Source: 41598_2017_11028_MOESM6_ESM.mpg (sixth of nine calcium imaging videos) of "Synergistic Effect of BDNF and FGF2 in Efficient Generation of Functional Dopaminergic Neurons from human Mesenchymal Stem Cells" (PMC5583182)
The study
The authors culture human mesenchymal stem cells from bone marrow, adipose tissue and dental pulp, treat them with neuronal induction media containing FGF2, with or without BDNF, and compare the resulting cells by shape, gene and protein markers, and calcium imaging.

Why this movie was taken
It is the adipose-derived sample given the 12-day induction (Neurobasal, B27, EGF and FGF2, 10 ng/ml each), with BDNF (50 ng/ml) added on day 9. Cells were loaded with the calcium dye Fura red AM (10 µM) and filmed on a Leica SP8 confocal at 488 and 457 nm; the ratio of the two reports cytosolic calcium. The frames show a single view, with green signal over a grey background image; the paper does not say which wavelength or quantity the green represents, so brightness alone may not equal calcium. Baseline was recorded, then 50 mM KCl was added to depolarise the cells; the moment of addition is not marked in the frames shown. The methods give 3 min per recording; no clock or scale bar is visible, and the frame interval is not stated.

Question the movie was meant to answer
Does the dye signal in these cells change when KCl is added, and if so when, where and in which cells?

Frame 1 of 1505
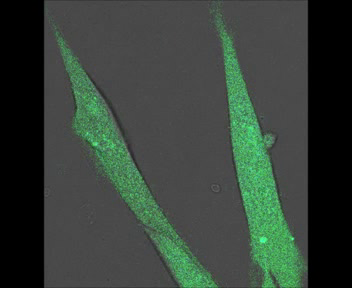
These are human adipose-derived mesenchymal stem cells after neuronal induction with BDNF, and the experiment asks whether they can turn depolarisation into a calcium signal. Esterases in the cytoplasm cleave Fura red AM and trap the dye inside the cells. Raising external potassium to 50 mM should shift the potassium equilibrium potential and depolarise the membrane; if the cells carry functional voltage-gated calcium channels, calcium would then enter, perhaps amplified by release from the endoplasmic reticulum. Pumps and exchangers would later restore resting levels. Fura red excited at 488 nm dims when it binds calcium, whereas excitation near 457 nm changes much less, so a rise could appear here as dimming or brightening, depending on what is displayed.

The cells are attached and retain dye, which suggests intact membranes. They are broad spindles tapering into single processes, without fine branched neurites in this field, so their shape remains close to that of mesenchymal cells. Dye fills their bodies fairly evenly. The right-hand cell is brighter than the upper left one, but thickness or loading could explain that. The few bright puncta are probably dye trapped in vesicles or lysosomes. This is presumably baseline; one frame cannot show calcium activity.

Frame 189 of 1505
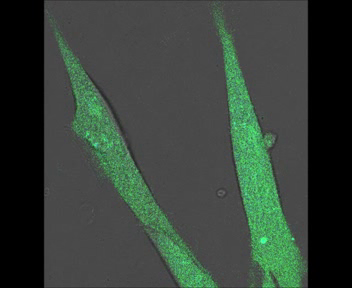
Both cells appear to be holding a steady resting state. Their dye signal keeps the same level and distribution from body to process, with no wave, local flash or lasting shift beyond the pixel noise. At rest, calcium leaking in from outside and from the endoplasmic reticulum is presumably balanced by pumps and exchangers, though a steady signal cannot give the calcium level itself. Undifferentiated human mesenchymal stem cells often show slow spontaneous calcium oscillations driven by IP3-receptor release, but none is visible here; the interval may be too short, or small events may be lost in the noise.

Neither cell retracts or rounds up, and the dye shows no obvious leakage or bleaching, so this stretch is a usable baseline. The large punctum in the right-hand cell stays in place, consistent with a stationary dye-filled compartment. Nothing suggests a KCl response yet, but since the addition is unmarked, this stretch cannot be called a failure to respond.

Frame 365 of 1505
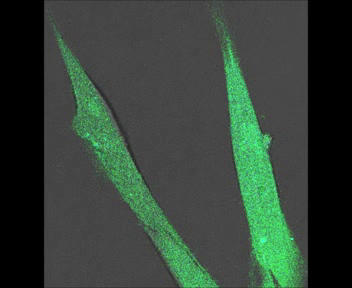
Both cells have begun to change their dye signal, probably because KCl has just reached them. They hold their resting level until about frame 300. Streaks cross the scan from about frame 298 to 310, and the loose particle between the cells is swept along toward the cells' upper processes and out of view by about frame 336, as expected if solution flowed in. Both cells brighten from about frame 304, within roughly one scan of each other, but at different speeds: by frame 365 the right-hand cell has gained about a third over rest and the left about a sixth. Neither shows a wavefront. A prompt, cell-wide rise would fit depolarisation opening calcium channels all over the membrane; the slower left cell may have fewer such channels or a smaller depolarisation.

However, brightening is opposite to what calcium does to Fura red's 488 nm signal, so the direction of the calcium change depends on the displayed quantity. The right cell also changes shape: dye starts to leave the far end of its upper process and the small attached body draws in against its flank, so contraction, shrinkage or a focus shift may contribute.

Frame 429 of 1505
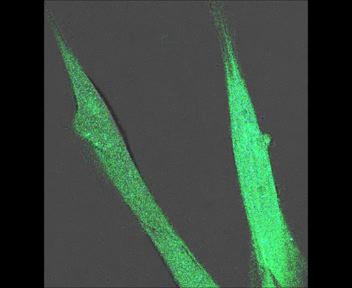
The right-hand cell is deepening its response rather than recovering, but its climb is already slowing: its dye signal rises steeply to about frame 400, then more gently, reaching nearly half above rest by frame 429, with no wavefront and no fall back toward baseline. If this signal rises with calcium, entry or store release is still outpacing the pumps and exchangers. Lasting KCl depolarisation could do this through slowly inactivating channels such as L-type; the gradual climb is less like a brief, spike-like transient.

The left cell is climbing too, more slowly but steadily, and is now about a quarter above rest. Both cells probably share one bath, so the difference lies in speed of response, perhaps through channel number, membrane potential or buffering.

The right cell also redistributes its dye. Between about frames 400 and 430 its thin lower flank and upper process dim while the thick body keeps brightening, as if cytoplasm were drawn into the body by actomyosin contraction or water loss. Round dye-poor spots and lengthwise streaks now stand out, probably dye-excluding organelles and cytoskeletal bundles; one spot was already faintly present, so a focus or thickness change may reveal them.

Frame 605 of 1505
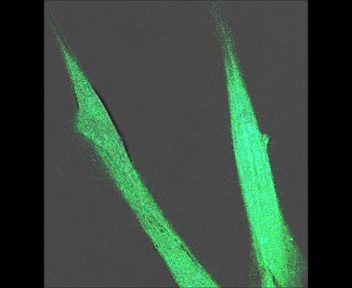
The left cell is now catching up: its dye signal climbs at a steady pace along the whole body, from about a quarter above rest at frame 429 to over 60% at frame 605, without a wavefront. The right cell meanwhile reaches a plateau by about frame 517, near 50% above rest, though its brightest parts are close to the display limit. Relative to its own resting level, the left cell's rise is therefore no weaker than the right's, only slower. If the signal rises with calcium, the left cell may have fewer voltage-gated channels, stronger buffering or a slower store contribution.

The left cell also narrows by roughly a tenth at its waist. Its side bulge draws inward, leaving faint material at the old margin, and its upper process loses dye. Calcium-driven actomyosin contraction, via calmodulin and myosin light-chain kinase, could do this. Alternatively, KCl added without osmotic compensation would draw out water and concentrate the dye. Sideways narrowing alone would not raise the cell's total signal this much, but more concentrated dye in a thin optical section could.

The right cell's lengthwise streaks persist while its round dye-poor spots disappear, probably organelles shifting, leaving focus or becoming masked.

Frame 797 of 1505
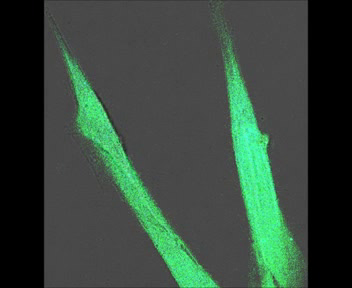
The left cell completes its rise while the right cell holds a plateau, so neither is returning to rest. Most of the left cell's remaining gain comes before about frame 700 and is strongest in its upper body; it then flattens at about 75% above rest, still without a wavefront. The right cell, about 50% above rest, slips by only about one percent, although display saturation in its brightest parts may hide small changes. If the signal rises with calcium, and KCl remains in the bath, continuing depolarisation could sustain entry through slowly inactivating channels, with pumps and exchangers now nearly balancing it in both cells.

The left cell's waist narrows a little further, and a dark seam sharpens between its thick body and the faint, thin margin beside it. This fits the cytoplasm drawing into a taller ridge, by actomyosin contraction or water loss. The narrowing ends at about the same time as the brightening, so the two may share a cause: thickening would put more dye in the optical section, and part of this brightening may not be calcium. The margin stays put, probably still adhering.

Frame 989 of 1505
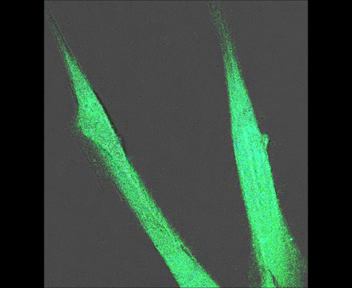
Both cells have settled into a sustained state: the left cell's climb has ended, and its signal is flat at about 75% above rest, while the right cell stays about 50% above. The right cell's whole body dims very slightly, by about one percent across this interval, which is too small to call recovery and could be slow bleaching or dye loss. If the signal rises with calcium, entry and removal are now roughly matched, as expected if KCl remains in the bath and some channels escape inactivation. A plateau this flat, with no oscillations, would equally suit cells that stay shrunken and hold concentrated dye, so it does not by itself show continuing calcium entry.

The reshaping has also stopped. The left cell's waist, the seam beside it and the faint adherent margin all hold their positions, so whatever drew the cytoplasm inward is now balanced or spent. Neither cell rounds up or blebs extensively, and both keep their dye, which argues against gross membrane damage.

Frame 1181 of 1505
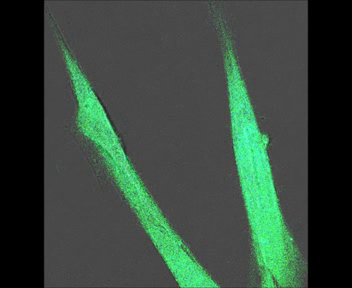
Both cells hold their sustained state: neither dye signal falls abruptly toward rest, rises again or oscillates. The only change is a very slow, even fade of about one percent over this interval, now seen in the left cell as well as the right. A loss this slow, spread through the whole body of both cells, looks more like bleaching or dye leakage than calcium clearance, though a very slow decline of calcium is not excluded. If the movie spans the stated 3 min, the right cell has stayed high for roughly 100 s since the bath was disturbed. In other cells, L-type channels partly inactivate within seconds of steady depolarisation, so a calcium plateau this long would need a residual window current, store-operated entry or slow clearance. Dye concentrated by shrinkage would also stay high, and display saturation could hide a modest decline in the right cell.

The left cell's waist and its faint attached margin do not move. The cell does not widen again, so if water loss narrowed it, volume recovery has not begun; maintained actomyosin tension would look the same.

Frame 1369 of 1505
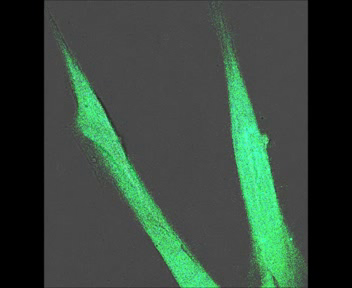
Both cells still hold their sustained state late in the recording, with no return toward the early resting level, no second rise and no oscillation. The slow fade continues at about one percent or less over this interval, similar in both cells. If the signal rises with calcium, pumps and exchangers have not restored rest, as expected while KCl remains. Without a washout, the movie cannot show whether the cells could recover. Stable, concentrated dye after water loss would look the same.

The cells' shape is stable too. The upper processes, which had lost dye toward their far ends while the cells were responding, now keep the same faint signal and width, and the left cell's waist and attached margin do not move. The redistribution of cytoplasm toward the cell bodies therefore accompanied the rise and then stopped without reversing, so neither refilling of the processes nor volume recovery is visible.

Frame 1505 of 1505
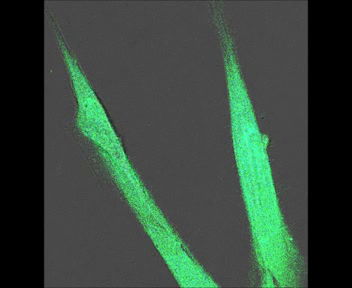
Both cells end the recording in the same sustained state, with no clear return toward rest, second rise or oscillation; only the very slow fade continues. The left cell's narrowed waist, its attached thin margin and the faint upper processes also hold.

Over the whole movie, both cells change their dye signal from the probable KCl addition onward, each along its whole body. They start together, but the right cell is half-way up in about 6 s and the left in about 20 s, if the movie spans 3 min. The left cell ends about 70% above its rest and the right just under 50%, so the slower cell is not the weaker one. If the signal rises with calcium, depolarisation-driven entry that outlasts channel inactivation, or slow clearance, could explain this. Water loss concentrating the dye remains a serious alternative, since both cells drew dye inward as they brightened. An osmotic control, the true 488/457 ratio and an L-type blocker would separate them. Even a real calcium rise would not prove neuronal identity: in other work, functional L-type channels were found in about 15% of undifferentiated human bone-marrow stem cells, and functional voltage-gated calcium channels in under 1% of human adipose ones (PMC6669004).

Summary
Adipose-derived stem cells after neuronal induction hold trapped Fura red. KCl should depolarise them, open any voltage-gated calcium channels and raise cytosolic calcium until pumps and exchangers restore rest. Times in seconds assume the movie spans the stated 3 min.

Both cells rest steadily until about frame 300 (36 s), with no oscillations. The bath is disturbed from about frame 298 to 310, probably by KCl addition, and both cells start to brighten at about frame 304. The right cell climbs fast: it is half-way up by frame 355 (42 s) and reaches a plateau by about frame 517 (62 s), some 50% above rest. The left cell climbs slowly: it is half-way up by frame 484 (58 s) and flat from about frame 700–800 (84–96 s), some 75% above rest. While they rise, both cells lose dye from thin margins and upper processes, and the left cell's waist narrows by about a quarter. Both then stay high to the end, fading by only a few percent. The cells remain attached spindles and retain dye, arguing against gross membrane damage.

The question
The movie answers this partly. The dye signal changes in both visible cells, along their whole bodies and without a wavefront, beginning within about a second of the bath disturbance. The response is sustained to frame 1505. The cells differ mainly in speed; relative to rest, the slower left cell gains more, though saturation may clip the right.

The link to KCl rests on an unmarked bath disturbance. Calcium entry is not established, because the displayed quantity is unknown and dye concentration, thickening or focus shift could also brighten the cells. The display appears to overlay two dye components, and both rise; if these are the two excitation wavelengths, calcium binding alone should dim the 488 nm one. In the companion movies, adipose cells given FGF2 alone also brighten slowly and stay bright, while uninduced ones brighten only modestly and then fade, so a sustained rise is not unique to BDNF. Two cells cannot establish how common the response is.

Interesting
1. Both cells draw dye inward as they brighten: the right from its lower flank and upper process (mostly frames 331–460), the left at its waist and upper process (about frames 430–800), while faint margins stay attached. This could mean calcium-driven actomyosin contraction or osmotic water loss. Uninduced adipose cells in the companion movie also narrow, so it does not depend on induction. I am confident of the narrowing, not the cause. Compare iso-osmotic KCl, equal-osmolarity sucrose and blebbistatin.

2. The two cells start together, but the left takes about three times longer to reach half its rise (about 20 s against 6 s). Channel number, membrane potential, buffering or rate of water loss may differ. I am confident of the difference in speed, and a shared onset makes slow mixing a less likely cause. Use fast perfusion with a tracer, then stain the same cells for L-type channels and neuronal markers.

3. Bright puncta lose contrast as the cells respond, but the right cell's large one stays in place and keeps about its own brightness to the end, while the surrounding cytoplasm rises toward it. The dye there may sit in a compartment, such as a lysosome, that does not follow the cytosol, although its brightness is near the display limit. I am confident that masking explains most of the lost contrast. Track a lysosomal marker with z-stacks.

